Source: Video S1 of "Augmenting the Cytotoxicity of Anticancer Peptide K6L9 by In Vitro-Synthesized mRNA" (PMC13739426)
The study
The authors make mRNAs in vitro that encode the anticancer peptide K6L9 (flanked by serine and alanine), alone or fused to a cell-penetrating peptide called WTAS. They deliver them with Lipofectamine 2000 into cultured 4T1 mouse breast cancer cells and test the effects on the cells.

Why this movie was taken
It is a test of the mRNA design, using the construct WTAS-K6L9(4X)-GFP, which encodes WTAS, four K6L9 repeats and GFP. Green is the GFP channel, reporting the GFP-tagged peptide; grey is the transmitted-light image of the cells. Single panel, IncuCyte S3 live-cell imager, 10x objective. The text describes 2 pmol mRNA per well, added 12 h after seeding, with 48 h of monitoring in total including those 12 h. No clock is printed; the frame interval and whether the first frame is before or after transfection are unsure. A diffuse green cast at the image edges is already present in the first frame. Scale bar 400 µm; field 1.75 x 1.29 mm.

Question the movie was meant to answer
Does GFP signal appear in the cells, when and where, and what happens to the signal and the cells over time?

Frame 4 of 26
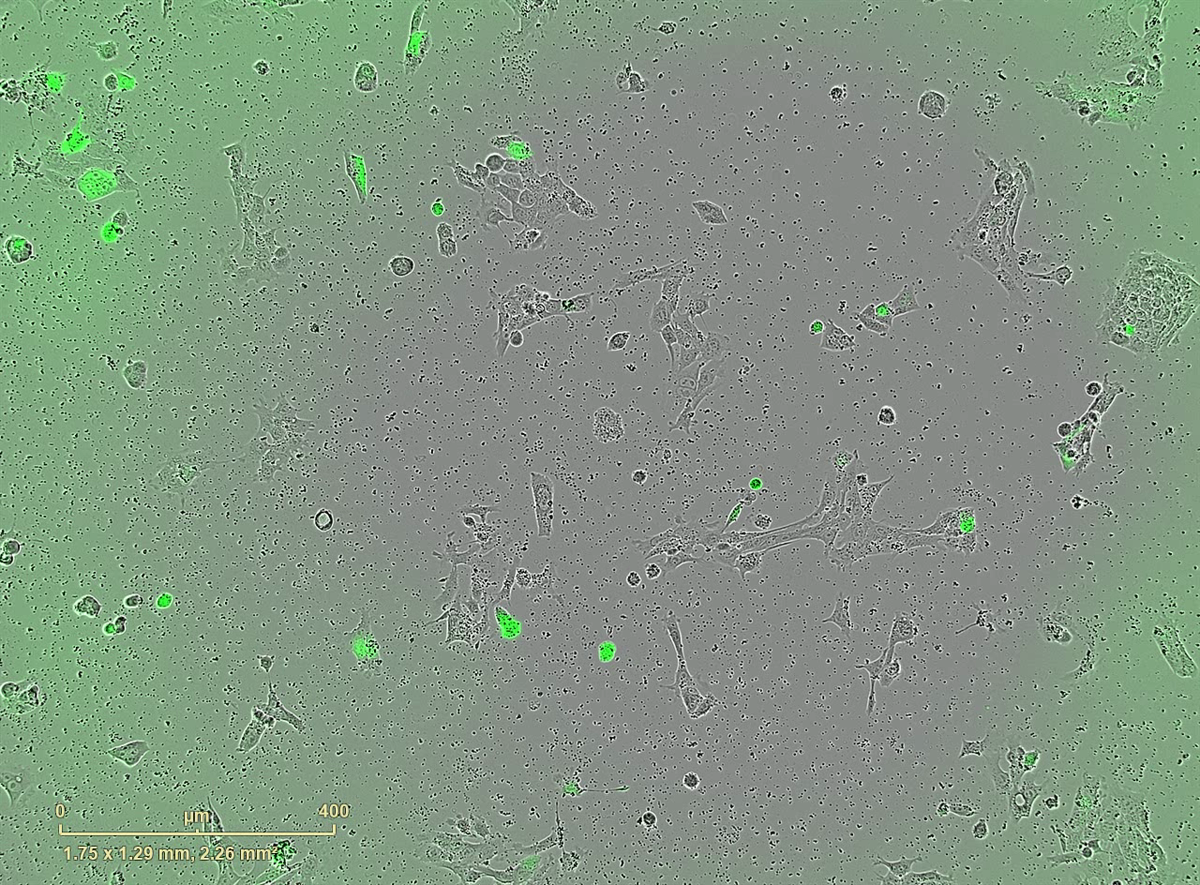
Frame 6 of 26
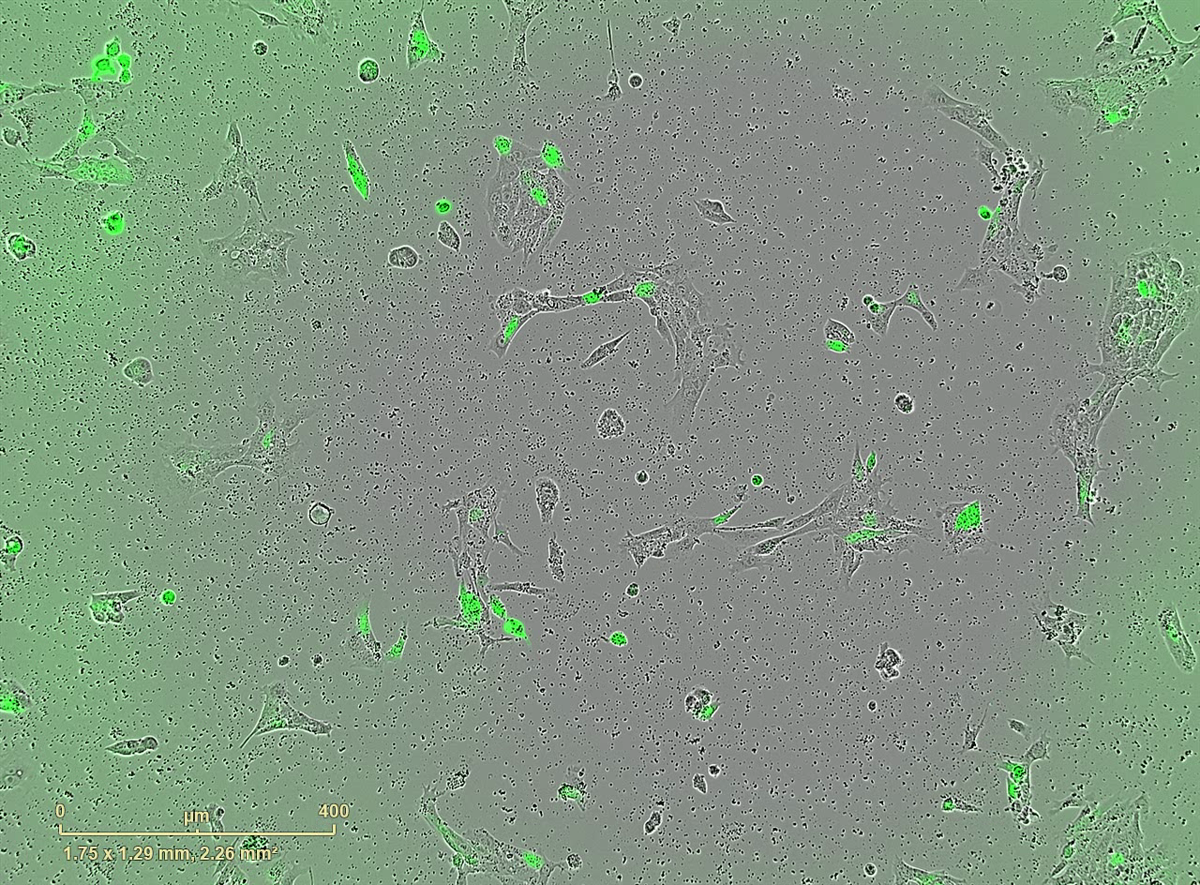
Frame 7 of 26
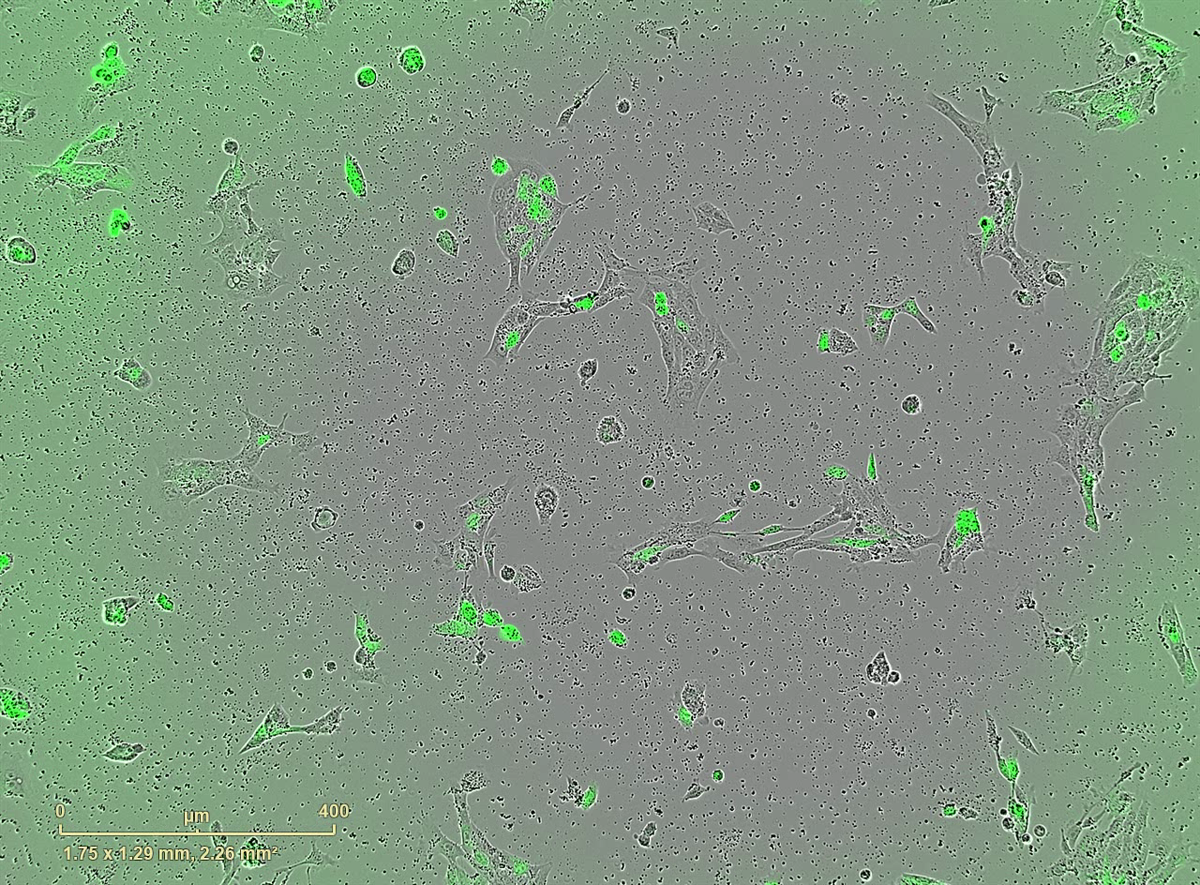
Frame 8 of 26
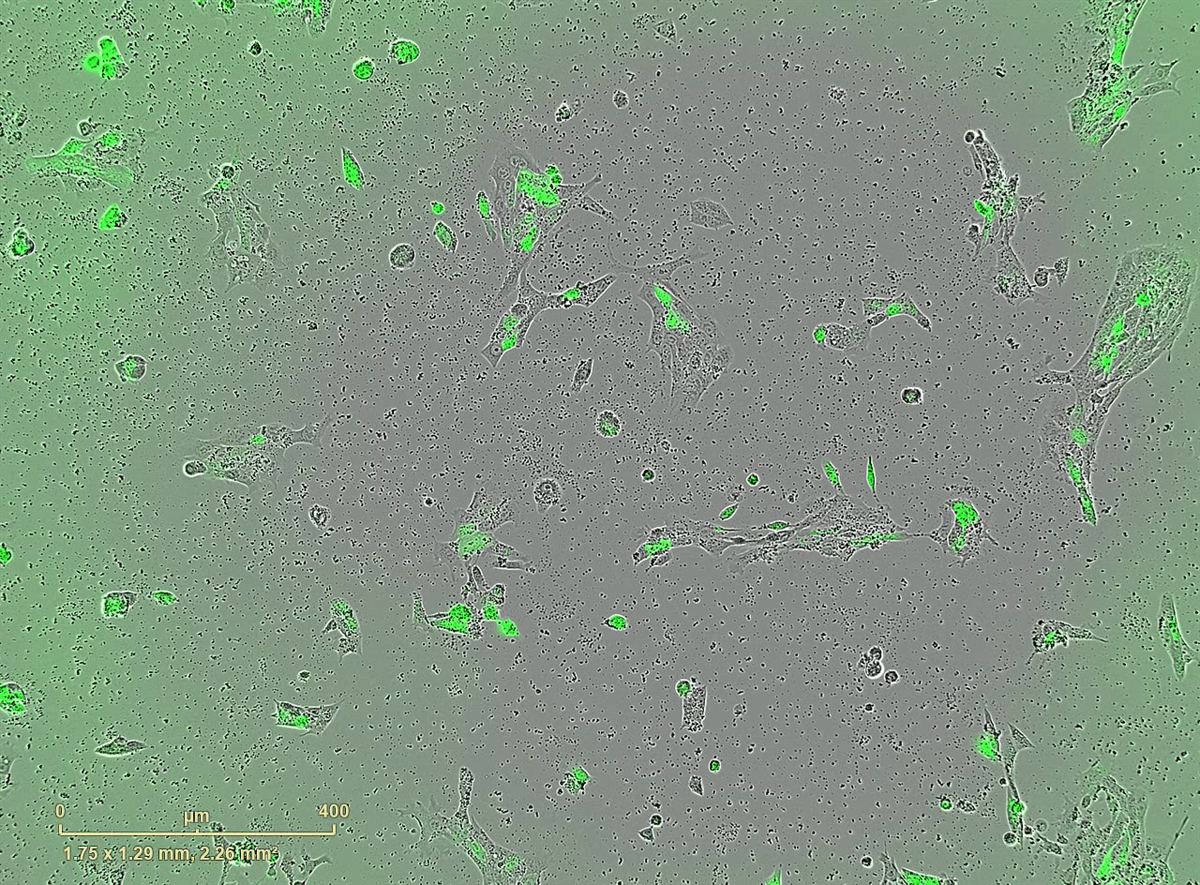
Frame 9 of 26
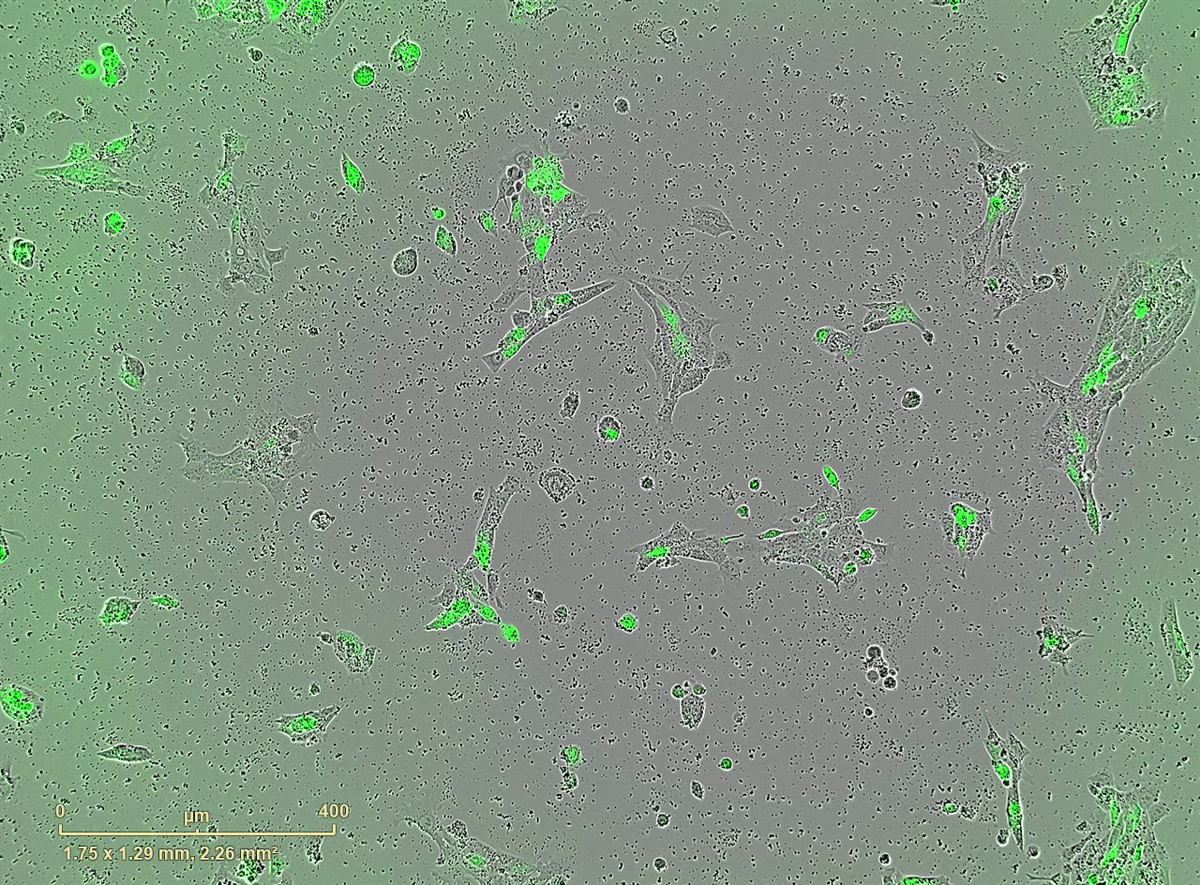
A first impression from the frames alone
A 'dark' group that collapses late includes or touches cells that expressed GFP earlier. Seen: the angular group that collapses into round bodies at frame 25 can be followed back to a granular round cell that had a bright GFP-positive body against it at frames 3-9. The bright signal fades at frames 10-12 as the group spreads, and the group then looks nearly dark until it collapses. Inference: low GFP at the time of collapse does not mean a cell never made the peptide. My notes used this collapse as evidence against assigning harm to the peptide, and that argument is weaker than I stated. The mostly dark right part of the lower-central strand also carried expressers at frames 9-15.

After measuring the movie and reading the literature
One dim breaking-up clump held a peptide maker
One clump of cancer cells that was almost unlabelled when it broke up had a brightly glowing, peptide-making cell attached hours earlier, but two other cells or clumps broke up without ever having shown a glow, so the link to death stays open.

The tests that would settle this finding cannot be run: cells merge between frames, and there is no nuclear marker, raw GFP or vehicle movie. Two checks that could be run went against the wider reading. A cluster at lower right showed no displayed green through frame 11 yet rounded and broke up by frames 9-10, and a lone dark spindle cell broke up at frame 16 after reading near zero through frame 13 and only weakly, mostly from adjacent debris, at frames 14-15.

The narrow observation holds. At frame 2 a small unlabelled cell lies against a granular one. From frame 3 the small cell carries GFP; it stands apart at frame 4 and is pressed against the granular cell at frames 5-9. Summed green rises from 0 to 21834 at frame 6, falls to 696 at frame 11, and returns to 5282 at frame 12 as a round green body reappears at the same edge. That rebound suggests (inference) that part of the darkness was thin spreading below the floor of a compressed overlay. Decline contributes too: an isolated expresser lost about 55% between frames 6 and 12, against 76% here.

Break-up is gradual from frame 18, and one flat cell is still spread at frame 25. Weak green sits among the late round bodies, 3938 at frame 25. I first took this as a trace of the expresser. It cannot be: the remains of the never-green cluster, broken up long before, reach 4544 at the same frame. Debris autofluorescence, uptake or late weak expression are all possible there. I therefore lower to 0.45 the chance that the former expresser is among the late bodies. Departure, engulfment and a contribution from a touching neighbour remain open.

Of five breaking-up cells or groups inspected, chosen by hand, three had shown GFP before and two had not. Only one of the three, the target, was near background before break-up; a second pair stayed green to the end, and the strand measurement is loose because the strand moves. Two islands that held expressers were still spread at frame 25, and a never-green spindle survived.

So the logic is right for one group: dimness at break-up does not prove absence of earlier peptide. It does not restore a case for peptide harm, which is untested. The paper plots the population rise and fall of GFP in Fig S2b and tracks no cell; its statement that GFP increases over 48 h in this video is not borne out by summed signal. Transient single-cell GFP after mRNA transfection is established (PMC6288153), as is the tracing problem when labelled cells die (PMC5050239).

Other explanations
A. The bright cell left or died before break-up. For: sum 98 at frame 17. Against: no departing green body seen; dim signal inside the outline at frames 13-16. 0.2.
B. The bright cell was engulfed by the granular cell. For: close wrapping at frames 6-9; the second pair near (700,710) shows a bright round body against a granular cell at frame 8 and green spread through the granular mass at frames 10-11, equally explained by overlap. Against: a round body reappears at the edge at frame 12; no optical sectioning. 0.15.
C. A neighbouring expresser contributed. For: faint right-hand lobe from frame 8, contact at frames 12-13. Against: that group separates by frame 14 with its own signal kept. As contributor 0.25, as sole later source 0.1.
D. Late green (frames 18-25) is debris autofluorescence, uptake or optics, not remaining peptide. For: the never-green cluster's remains reach 4544 at frame 25 against 3938 here; vehicle counts creep up late in Fig S2b. Against: a spread cell at frames 16-20 in that cluster could be a late weak expresser. 0.5 for the late residual; excluded as explanation of frames 4-9.
E. Break-up does not depend on the cell's own expression (lipofection stress, peptide from neighbours, ordinary death). For: 2 of 5 broke up with no displayed GFP before. Against: undetected expression below the floor is possible. Not separable here.

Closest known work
PMC13739426 (source, opened): population rise and fall of GFP and well-level toxicity; no cell tracked.
Nearest outside paper: PMC6288153 (opened at passages): single-cell time-lapse after eGFP or d2eGFP mRNA transfection; eGFP peaks near 9 h and stays stable to 30 h, d2eGFP peaks near 10 h and declines. Same: transient single-cell GFP after one mRNA dose. Differs: non-toxic reporters; fate not treated in passages read.
PMC5050239 (opened at passages): review saying GFP-tagged cells are prone to death and so cannot be accurately traced; cites plasmid-transfected fibroblasts that lost GFP signal and disappeared after 120 h. Same caution, different system.
PMC5003484 (search result only): single-cell arrays timing nanoparticle-induced death.
Left as new: only this one group's history in this movie, plus two break-ups with no displayed GFP beforehand.

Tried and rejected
Raw green-excess sums: dropped for baseline offset and cells inside "empty" boxes; replaced by thresholded sums with screened boxes. Residual late green as a marker of former expressers: rejected after a never-green cluster's debris reached the same level. Pure display artefact for frames 3-9: rejected (peaks 44-180, 0 at frame 2, 0 throughout in a never-green spindle). Decay alone: insufficient, frame 12 exceeds frame 11. Single abrupt collapse at frame 25: rejected. Field-wide collapse risk: not possible without a nuclear label. A dark cell near (555,620) breaking up from about frame 16 was not counted because its origin before frame 10 is unclear and its fixed box misses it in several frames.

